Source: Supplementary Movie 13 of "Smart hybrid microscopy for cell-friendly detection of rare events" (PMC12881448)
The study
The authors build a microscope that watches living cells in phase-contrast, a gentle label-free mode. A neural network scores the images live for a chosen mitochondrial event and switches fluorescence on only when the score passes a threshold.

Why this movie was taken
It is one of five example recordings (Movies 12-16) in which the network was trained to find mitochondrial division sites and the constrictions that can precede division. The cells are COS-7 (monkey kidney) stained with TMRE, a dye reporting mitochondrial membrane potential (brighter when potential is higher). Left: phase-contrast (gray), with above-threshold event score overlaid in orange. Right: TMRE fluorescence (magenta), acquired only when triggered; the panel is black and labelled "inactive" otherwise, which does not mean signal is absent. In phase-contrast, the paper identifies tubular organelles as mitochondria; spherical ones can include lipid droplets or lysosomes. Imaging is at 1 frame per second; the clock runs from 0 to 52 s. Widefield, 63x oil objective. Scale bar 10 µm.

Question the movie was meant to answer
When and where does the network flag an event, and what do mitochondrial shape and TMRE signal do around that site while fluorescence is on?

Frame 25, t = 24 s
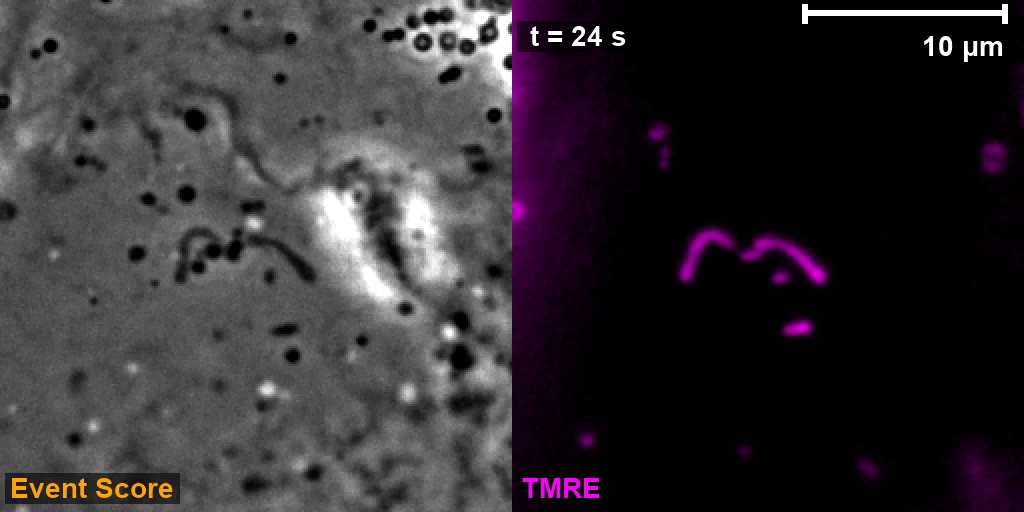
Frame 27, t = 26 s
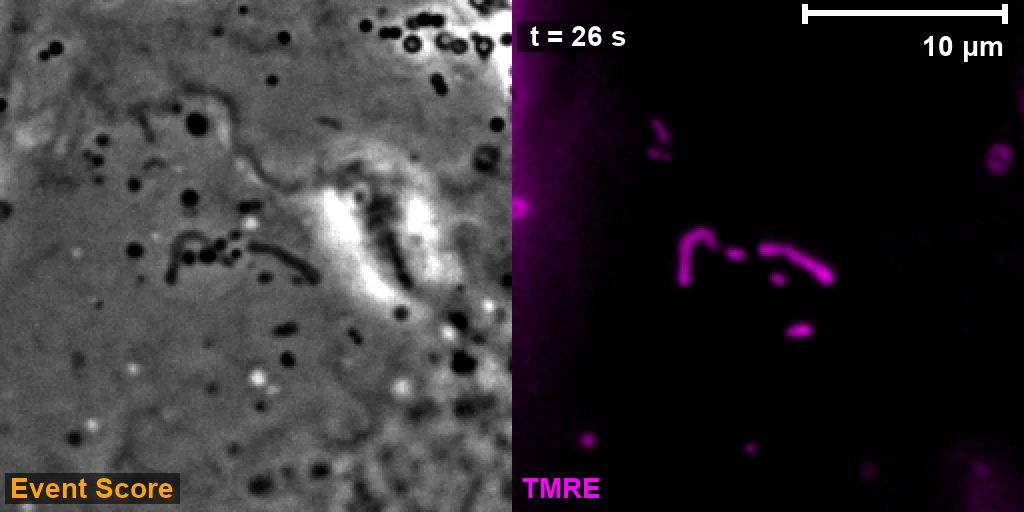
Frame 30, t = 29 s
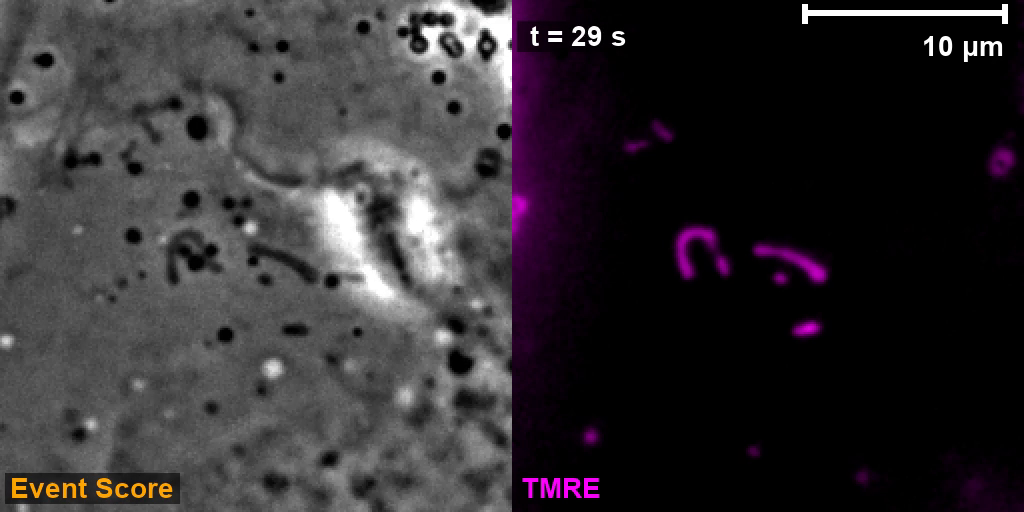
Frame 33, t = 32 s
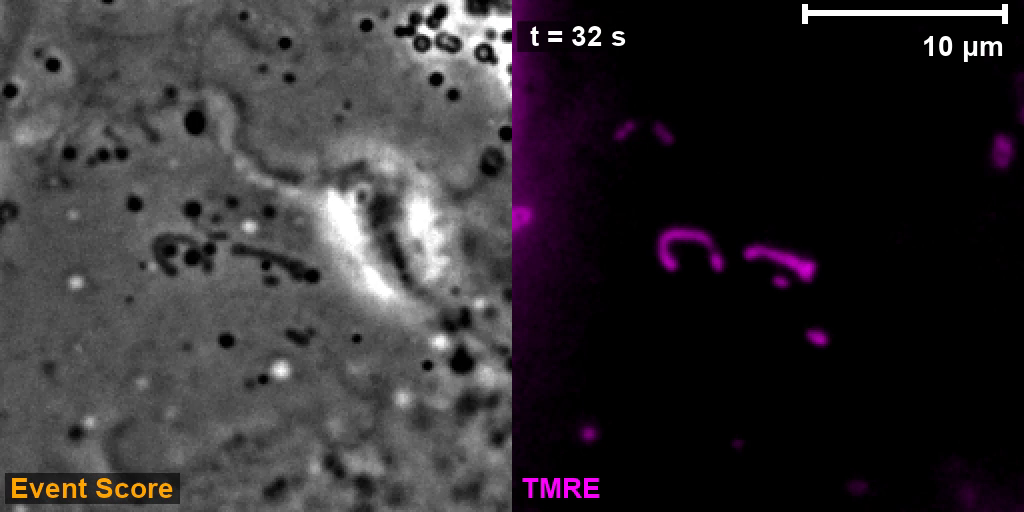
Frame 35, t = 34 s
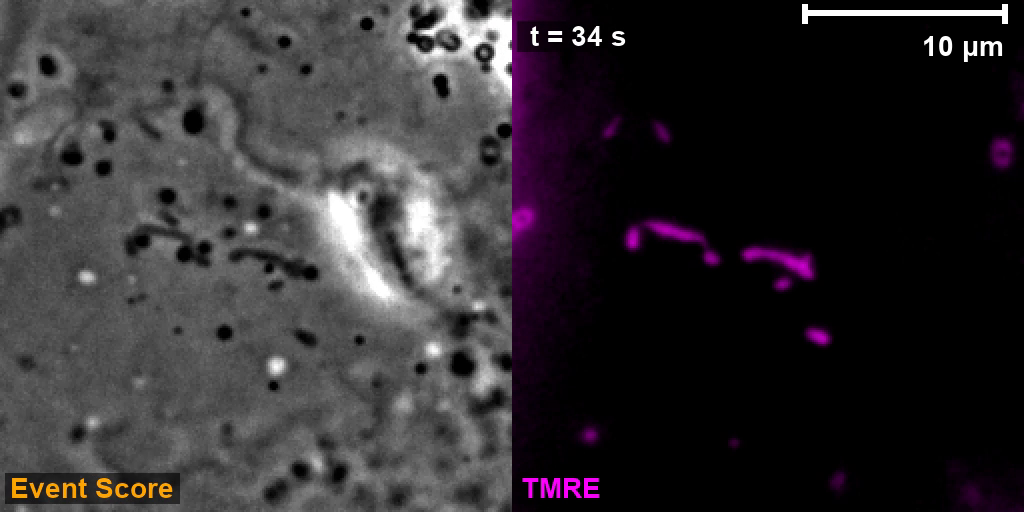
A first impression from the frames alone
One half flickers in membrane potential about 10 s after the neck opens, while the other stays steady. Seen (27 s value from the notes' measurement; that frame is not in the sheets): TMRE falls to about half within 1 s along the whole darker half, still looks dim at 28 s, and recovers to nearly 90% by 31-32 s. The hooked half and short rod do not dim. Established: single-mitochondrion flickers occur in other cells, and electrically joined mitochondria change together. Inference: the halves were electrically separate by then. The flicker could follow light stress, brief pore opening, or the touch by the other half's tip at 24 s.

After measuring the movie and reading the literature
One mitochondrial half briefly loses potential after division
In one dividing mitochondrion, one of the two halves lost about half of its membrane-potential dye within a second, seven to nine seconds after the halves came apart, and regained most of it over five seconds, an event the authors themselves mark with an arrowhead.

What could not be tested comes first. The movie has no potential-independent marker, no light series and no rate of flickers in undivided mitochondria, so the cause of this event stays open. The evidence is one event in one half of one mitochondrion.

That mitochondrion is flagged at 16 s. When TMRE imaging starts at 18 s it shows a thin neck, and the two halves are separate by 20 s. At 27 s the right half dims along its whole length to 47% of its signal one second earlier, then climbs to 68, 77, 84, 88 and 89%. Ridge intensity, independent of mask size, falls to 56%. The dip is 7-9 s after separation, a little less than the first reader wrote.

It is not optical: phase contrast of the same half, fluorescence width and sharpness are unchanged, and bleaching does not reverse. The left half, a rod and a dot do not dim. They appear to rise, but by no more than they fluctuate in other frames, so a transfer of potential between partners is not shown. That the loss stops at the gap supports the reader's inference that the halves were electrically separate; this remains inference.

The reader's candidate triggers are not resolved. The tips approach at 24 s and a granule lies between them at 27 s, yet a thresholded gap of 9-17 px remains. Light stress stays possible: here and in Movie 14 the dip begins nine seconds after light-on. Three other division movies gave no whole-object flag, which speaks against a simple light effect, although the tracker cannot see subdomain losses.

Movie 14 is the one repeat in five movies opened. A rod near the flagged site loses its TMRE and regains it while its phase image persists. An organelle about 9 um away also dims, one part before the other, and recovers, again with its phase image intact. That distant organelle was not seen to divide in the frames viewed, which argues against flickers belonging to division alone. Two flags in Movie 6 were caused by the printed label.

The source paper already reports this: Supplementary Fig. 9a shows the sequence with an arrowhead at 27 s, and the text counts significant fluctuations in 4 of 20 divisions. Related dips are known in coupled mitochondria, constricting ones and single ones.

The event is real, ordinary in kind and already marked by its authors. This check adds only a trace and controls.

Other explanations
1) Focus or stage artefact, under 3%: phase darkness, TMRE width and sharpness unchanged, dot beside it not dimmed. 2) Bleaching, under 1%: signal returns. 3) Light-evoked flicker as trigger, about 40%: for, onset 9 s after light-on here (f19 -> f28) and in Movie 14 (f17 -> f26), and there an organelle about 9 um from the flagged site dims too; against, 2 movies, a window of about 20 s, 3 other division movies with no whole-object flag under the same light protocol, no dose series. 4) Division- or tension-linked, about 20%: for, this half and the Movie 14 rod both lie by a flagged site, and the authors count 4 of 20 divisions; against, the distant Movie 14 organelle and the paper's spontaneous flicker in a lipid-droplet movie. 5) Renewed tip contact or brief fusion pore, about 10%: for, tips look touching at 24 s and a granule lies between them in phase at 27 s; against, a thresholded gap of 9-17 px at f25-f28 and no left-half gain beyond jitter. The rest, about 30%: spontaneous, cause unknown. The trigger cannot be told.

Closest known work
PMC12881448 (source, opened): the same event, arrowed; left as new is only the trace and controls. PMC3981180 (opened): TMRM depolarizations with matrix pH flashes that spread between contiguous mitochondria, proposed to follow a fusion pore; same kind of dip, not after scission. PMC5472732 (opened): transient depolarization during inner-compartment constriction before division in neurons; ours is after separation. PMC8278022 (opened): spontaneous transient depolarization of single mitochondria with TMRE, promoted by ROS in living cells; no division. PMC4244163 (title and opening only): photo-induced reversible TMRM flickering, relevant to the light rival.

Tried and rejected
Focus loss, bleaching, repeated frames. Neighbour gain as a sign of a fusion pore: left +6%, rod +12%, dot +32%, all within those objects' own jitter. Movie 6 flags: printed label clips the object. Third Movie 14 flag, a 267 px object at f20: dropped, drop barely past the limits (0.68, 0.79), not inspected. Movie 12 subdomain loss: not isolated in my crop, so neither confirmed nor refuted here. Unreliable values left out: object linking at f19-20 and dot at f34-37; left-half ridge at f34, 35, 37.

